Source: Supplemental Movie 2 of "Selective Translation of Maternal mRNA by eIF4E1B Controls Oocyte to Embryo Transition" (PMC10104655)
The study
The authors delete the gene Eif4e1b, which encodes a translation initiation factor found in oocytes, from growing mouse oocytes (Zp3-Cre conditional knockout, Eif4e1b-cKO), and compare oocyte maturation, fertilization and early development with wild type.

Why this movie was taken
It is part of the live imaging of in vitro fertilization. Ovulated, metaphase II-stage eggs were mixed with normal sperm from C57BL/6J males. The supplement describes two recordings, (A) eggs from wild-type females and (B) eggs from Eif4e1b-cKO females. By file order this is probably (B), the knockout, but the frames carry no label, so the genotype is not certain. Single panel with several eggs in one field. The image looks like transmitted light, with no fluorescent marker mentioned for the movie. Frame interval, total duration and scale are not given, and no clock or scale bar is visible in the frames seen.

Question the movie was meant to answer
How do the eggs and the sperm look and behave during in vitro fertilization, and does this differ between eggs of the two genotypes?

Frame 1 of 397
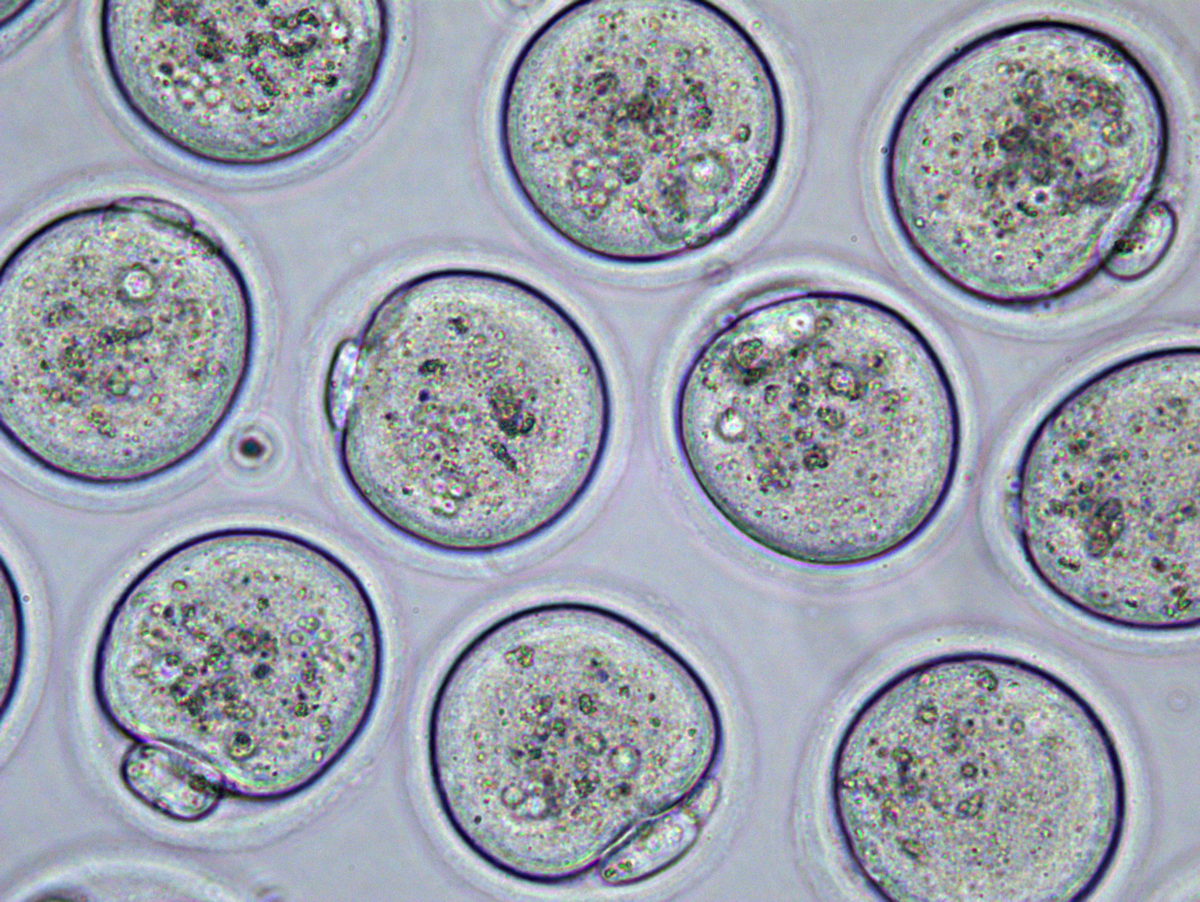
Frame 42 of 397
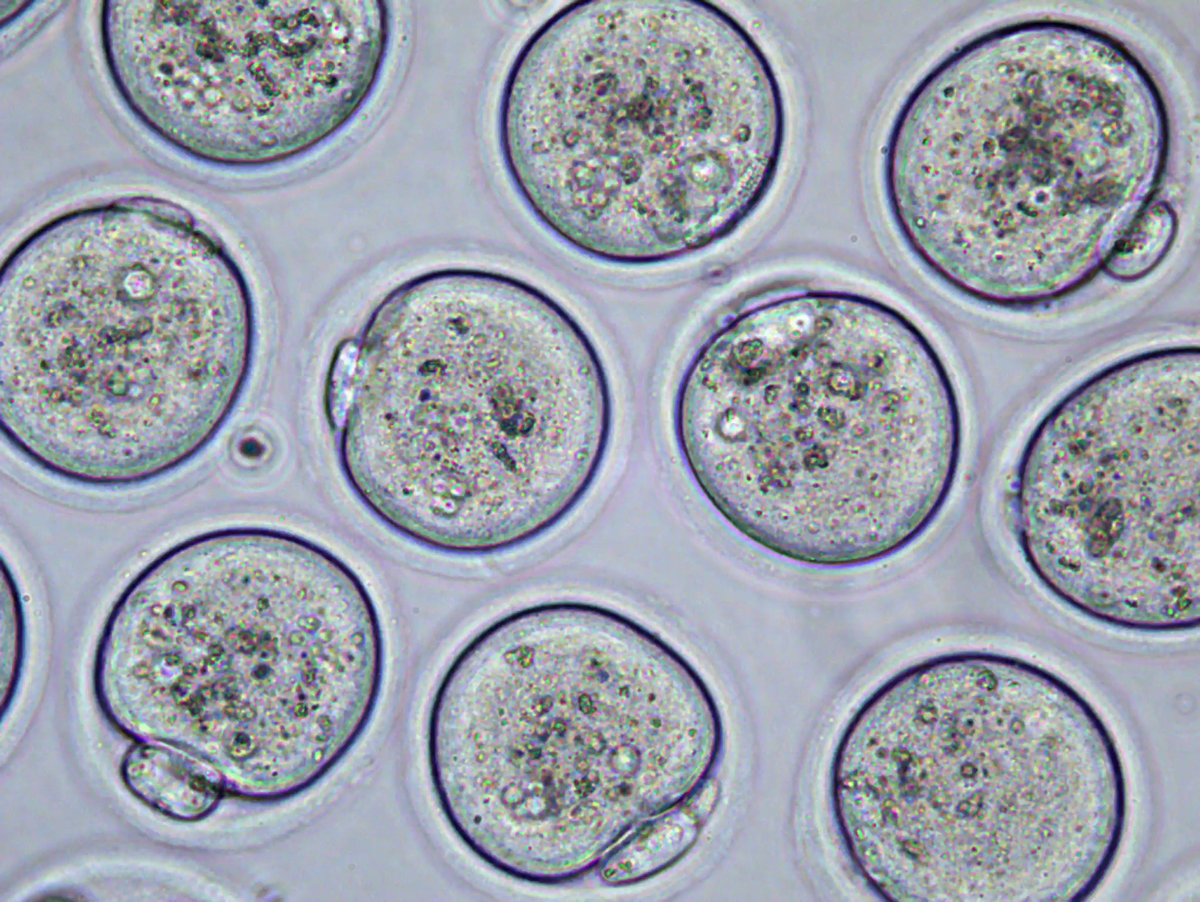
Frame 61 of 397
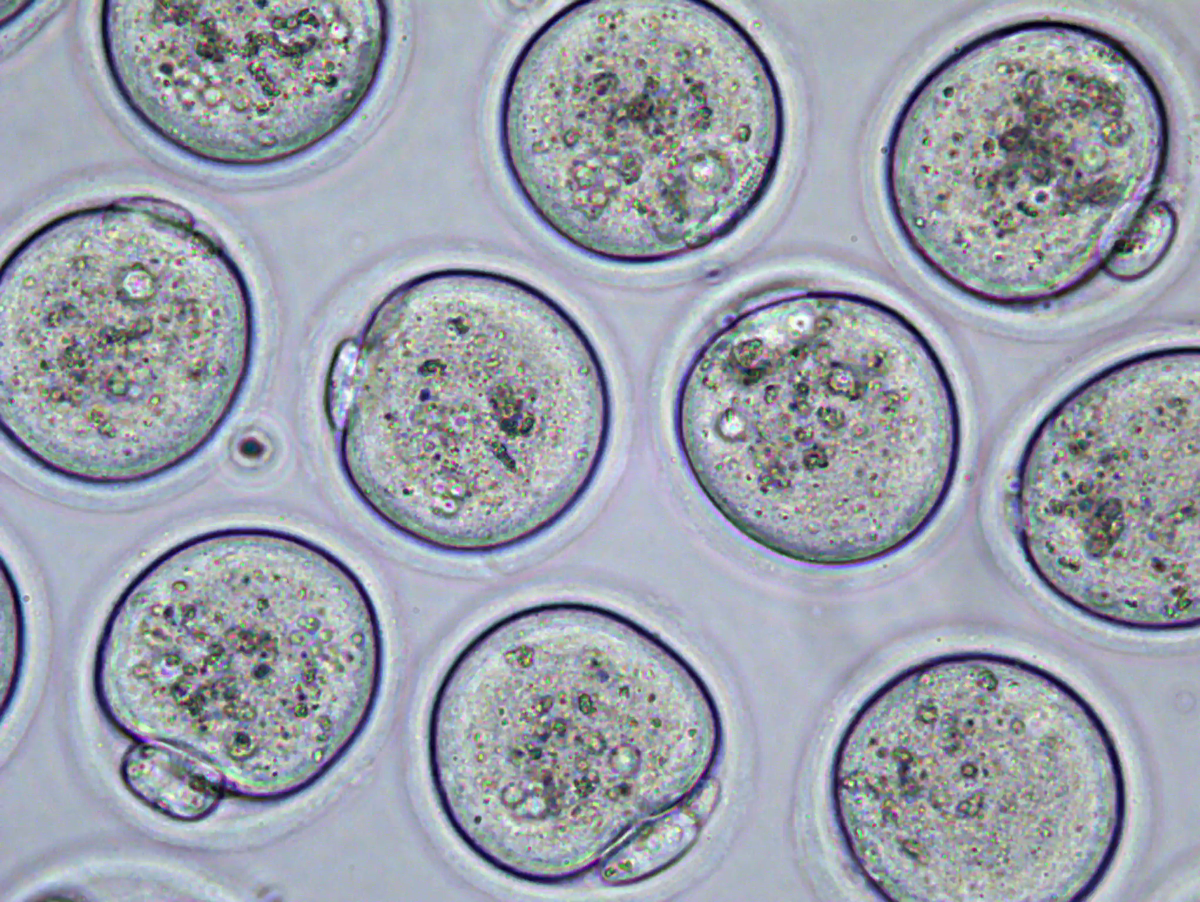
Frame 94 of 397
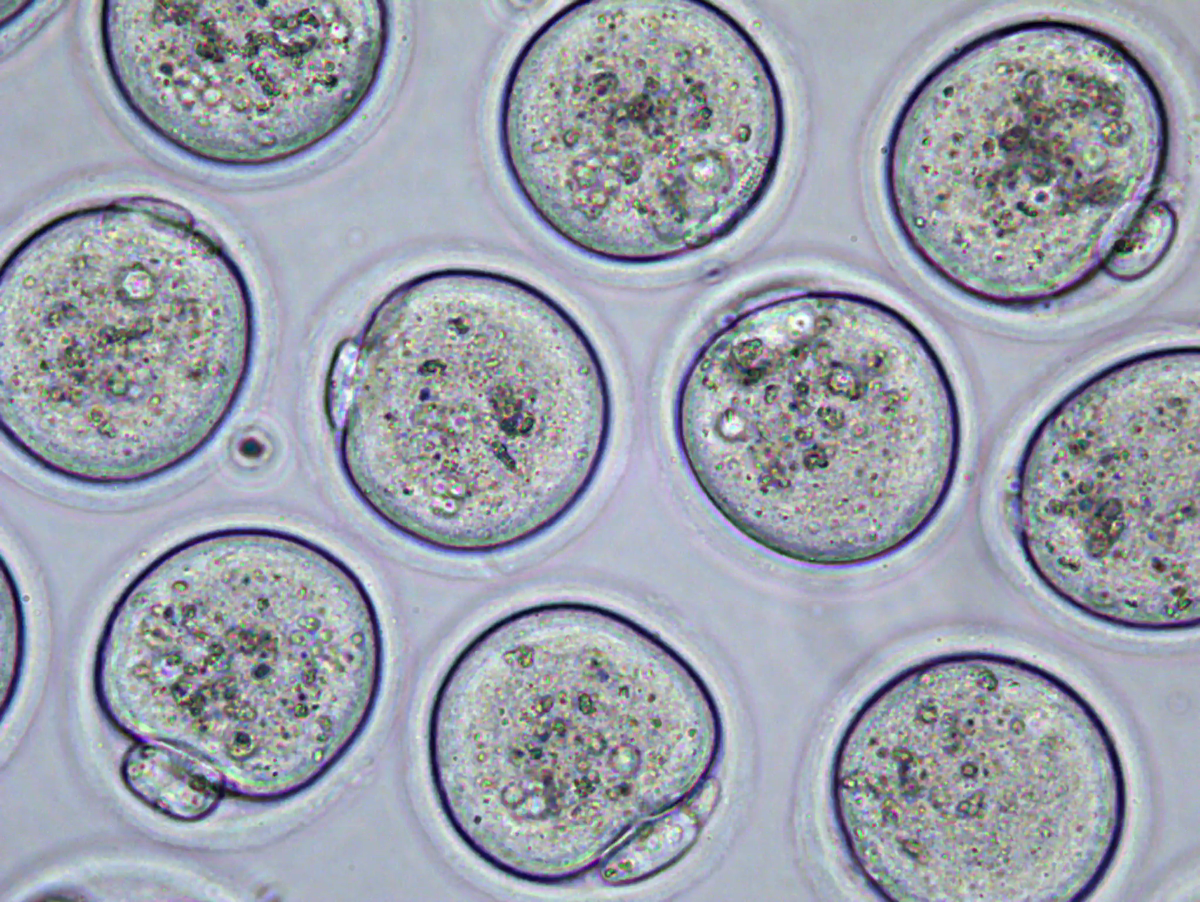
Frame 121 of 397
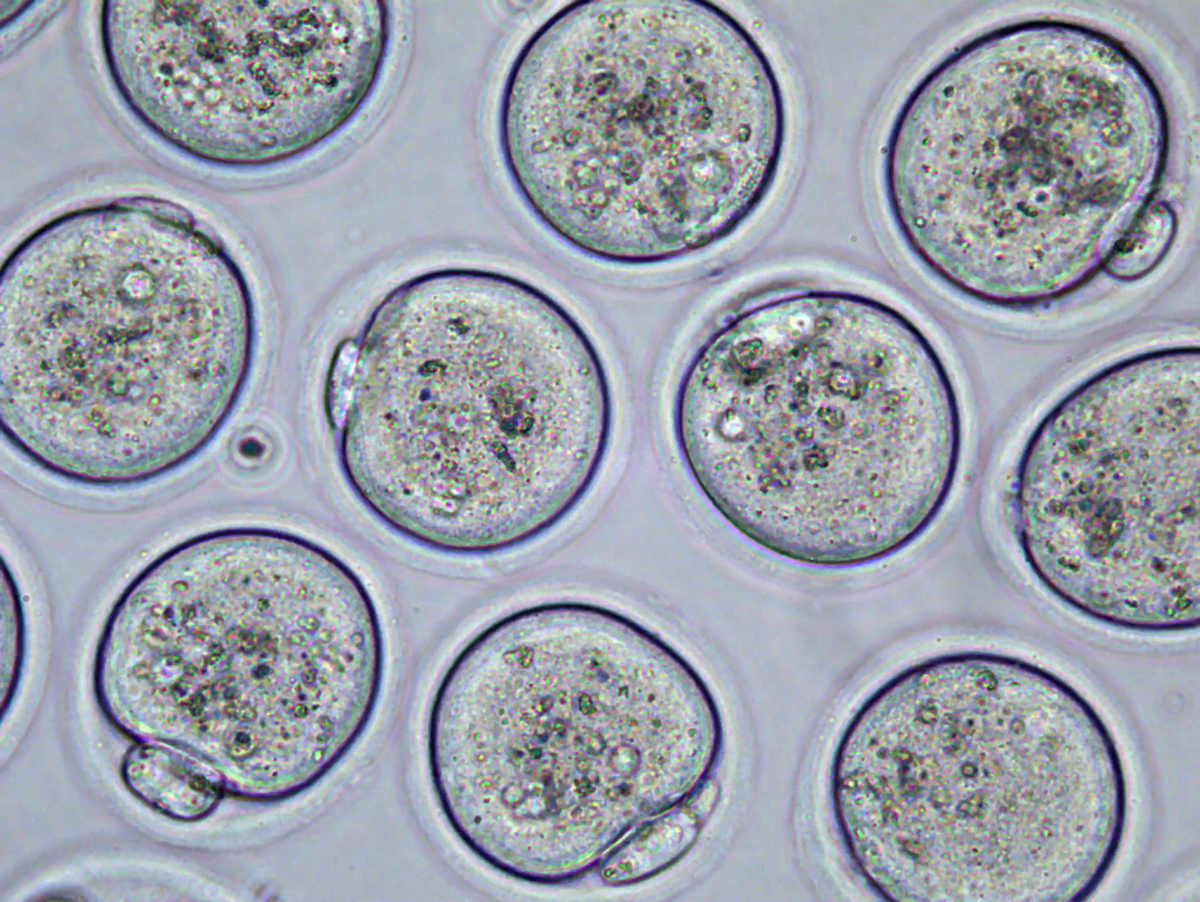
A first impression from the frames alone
No actively moving sperm anywhere, although the recording is described as in vitro fertilization and probably filed as the knockout. Frames: across all 397 frames no sperm is seen swimming, beating or crossing a zona, and no zona holds a crowd of moving bodies. My notes record several beating sperm under the zonae in the companion recording. Background: file order makes this the knockout, but the frames carry no label. The supplement, as quoted in my notes, attributes sperm under the zona to knockout eggs. Inference: by content these eggs resemble the wild-type description better. Either the two files are swapped, or this knockout field lacks the phenotype. If the labels are swapped, the contrast fits a zona block that works here and fails in the companion. Few sperm, washing, focal plane and timing after insemination could produce the same contrast.

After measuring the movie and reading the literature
Sperm-free field probably shows normal eggs, not knockouts
No beating sperm can be seen in or around 10 of 10 mouse eggs in this recording while 5 of 10 eggs in its partner recording hold them, so the two unlabelled files are probably in reverse order (normal eggs here, knockout eggs there); one egg here shakes rhythmically for an unseen reason.

After in vitro fertilization, sperm that cross the zona but do not fuse can stay beating in the space around the egg. Does this recording lack such sperm, and what does that say about its genotype? The decisive tests, original labels and a focal series, are not available.

Visible beating sperm are absent: 0 of 10 eggs here give a tail-like motion signal, against 5 of 10 in the companion. The counts hold for thresholds of 0.5 to 0.9; a looser one adds one companion egg. In two companion eggs inspected closely, tails change shape under the zona. Companion tail motion pasted into an egg here is found at a quarter of its contrast but missed at a tenth. Defocused or out-of-frame sperm would be missed.

'Nothing moves anywhere' is too strong. One of ten eggs, at the top edge, shakes as a body near 0.22 cycles per frame, most toward its cut-off side, and nearly stops after about frame 300. Zona-bound sperm are known to rotate mouse eggs, so an unseen sperm is possible. But no sperm is seen, four of five companion eggs with visible sperm do not shake this way, and four other eggs here carry weak peaks at the same frequency. The cause is open.

The caption assigns perivitelline sperm to Eif4e1b-cKO eggs and lists wild type first. Fig. 3D plots them in roughly 1-2% of wild-type and 51% of cKO eggs. If those rates apply, 0 of 10 would be expected in a knockout field less than once in a thousand. The plain answer is that file order runs opposite to the caption and this is the control. That is inferred from one unlabelled field per condition. Independent work finds multiple perivitelline sperm in 47% of fertilized mouse oocytes in standard IVF, so the sign alone does not identify a knockout.

A zona block working here and failing there is untested. The source shows less CD9 in cKO eggs, about 26% fertilization and no significant rise in polyspermy. Fusion-defective gametes accumulate sperm in the same place, and eggs that are not fertilized would also not raise a zona block. ZP2 cleavage and cortical granule assays would separate the two.

The biology is the source paper's own result. What remains is a probable file-order mismatch, and a shaking egg of unknown cause. Interest is low.

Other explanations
1. Files in stated order, this knockout field lacking the phenotype. For: file numbering; only about half of cKO eggs are affected. Against: both counts (0/10, 5/10) contradict Fig. 3D. About 0.06.
2. Technical contrast (focus, washing, sperm dose, timing) as sole cause. For: none of these is known; the rims look different; one egg shakes with no visible cause; tails at 10% contrast are missed. Against: 10 of 10 eggs negative, tails detectable to 25% contrast. About 0.06 as sole cause; a contribution is not excluded.
3. Mechanism: failed zona block. Not tested in either movie; needs ZP2 cleavage and cortical granule assays. The source shows a weaker CD9 band in cKO MII oocytes, only ~26% fertilized and no significant rise in polyspermy, so poor membrane fusion explains trapped sperm at least as well (inference, about 0.7 versus 0.2 for a primary zona defect). Unfertilized eggs would also fail to raise a zona block secondarily. WEE2 is reduced too, so more than one egg-activation or fusion step may be affected.
4. Vibrating egg: stage shake or compression. Against: about five-fold or more above all nine other eggs. For: weak peaks at the same frequency in four other eggs, so a weak shared component remains. Another moving object beyond the frame edge is not excluded.

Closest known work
Nearest: PMC10104655 (source, opened): same contrast, quantified. Left as new: only the probable file-order mismatch and one vibrating egg.
PMC7093486 (opened, passages): Spaca6-null sperm accumulate in the PVS of 50.5% of eggs versus 8.2% with WT sperm, with video; same appearance, but the defect is in sperm. States that Izumo1, Cd9 or Juno loss gives the same accumulation.
PMC12894720 (opened, passages): real-time mouse IVF; multiple PVS entry in 47% of fertilized oocytes; fusion block, not penetration block, prevents polyspermy. No Eif4e1b in the passages read.
PMC5293279 (opened, passages): ovastacin and ZP2 cleavage as zona block; bears on the proposed mechanism only.
PMC5335560 (opened, passages): zona-bound sperm rotate mouse eggs; differs, since here one egg vibrates by a fraction of a pixel with no sperm seen.
PMC10883267 (not opened; abstract in search): zebrafish eIF4E1b; no sperm phenotype mentioned.

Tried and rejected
Dark body between top and mid-right zonae as a beating sperm: it drifts, no 0.22 peak, correlation -0.23 with the vibrating egg.
Medium spots as sperm: round, slowly wandering, no tail.
Lower-right egg's variance as sperm activity: slow drift of ~2.4 px.
Absence of swimmers in the medium as evidence of genotype: not clear in either field.
Vibration as a general sign of sperm: failed in 4 of 5 companion eggs with visible sperm.
Threshold choice as the cause of the 0/10 versus 5/10 contrast: stable from 0.5 to 0.9.
Zona block as a demonstrated mechanism: no assay; CD9 loss offers a fusion explanation.

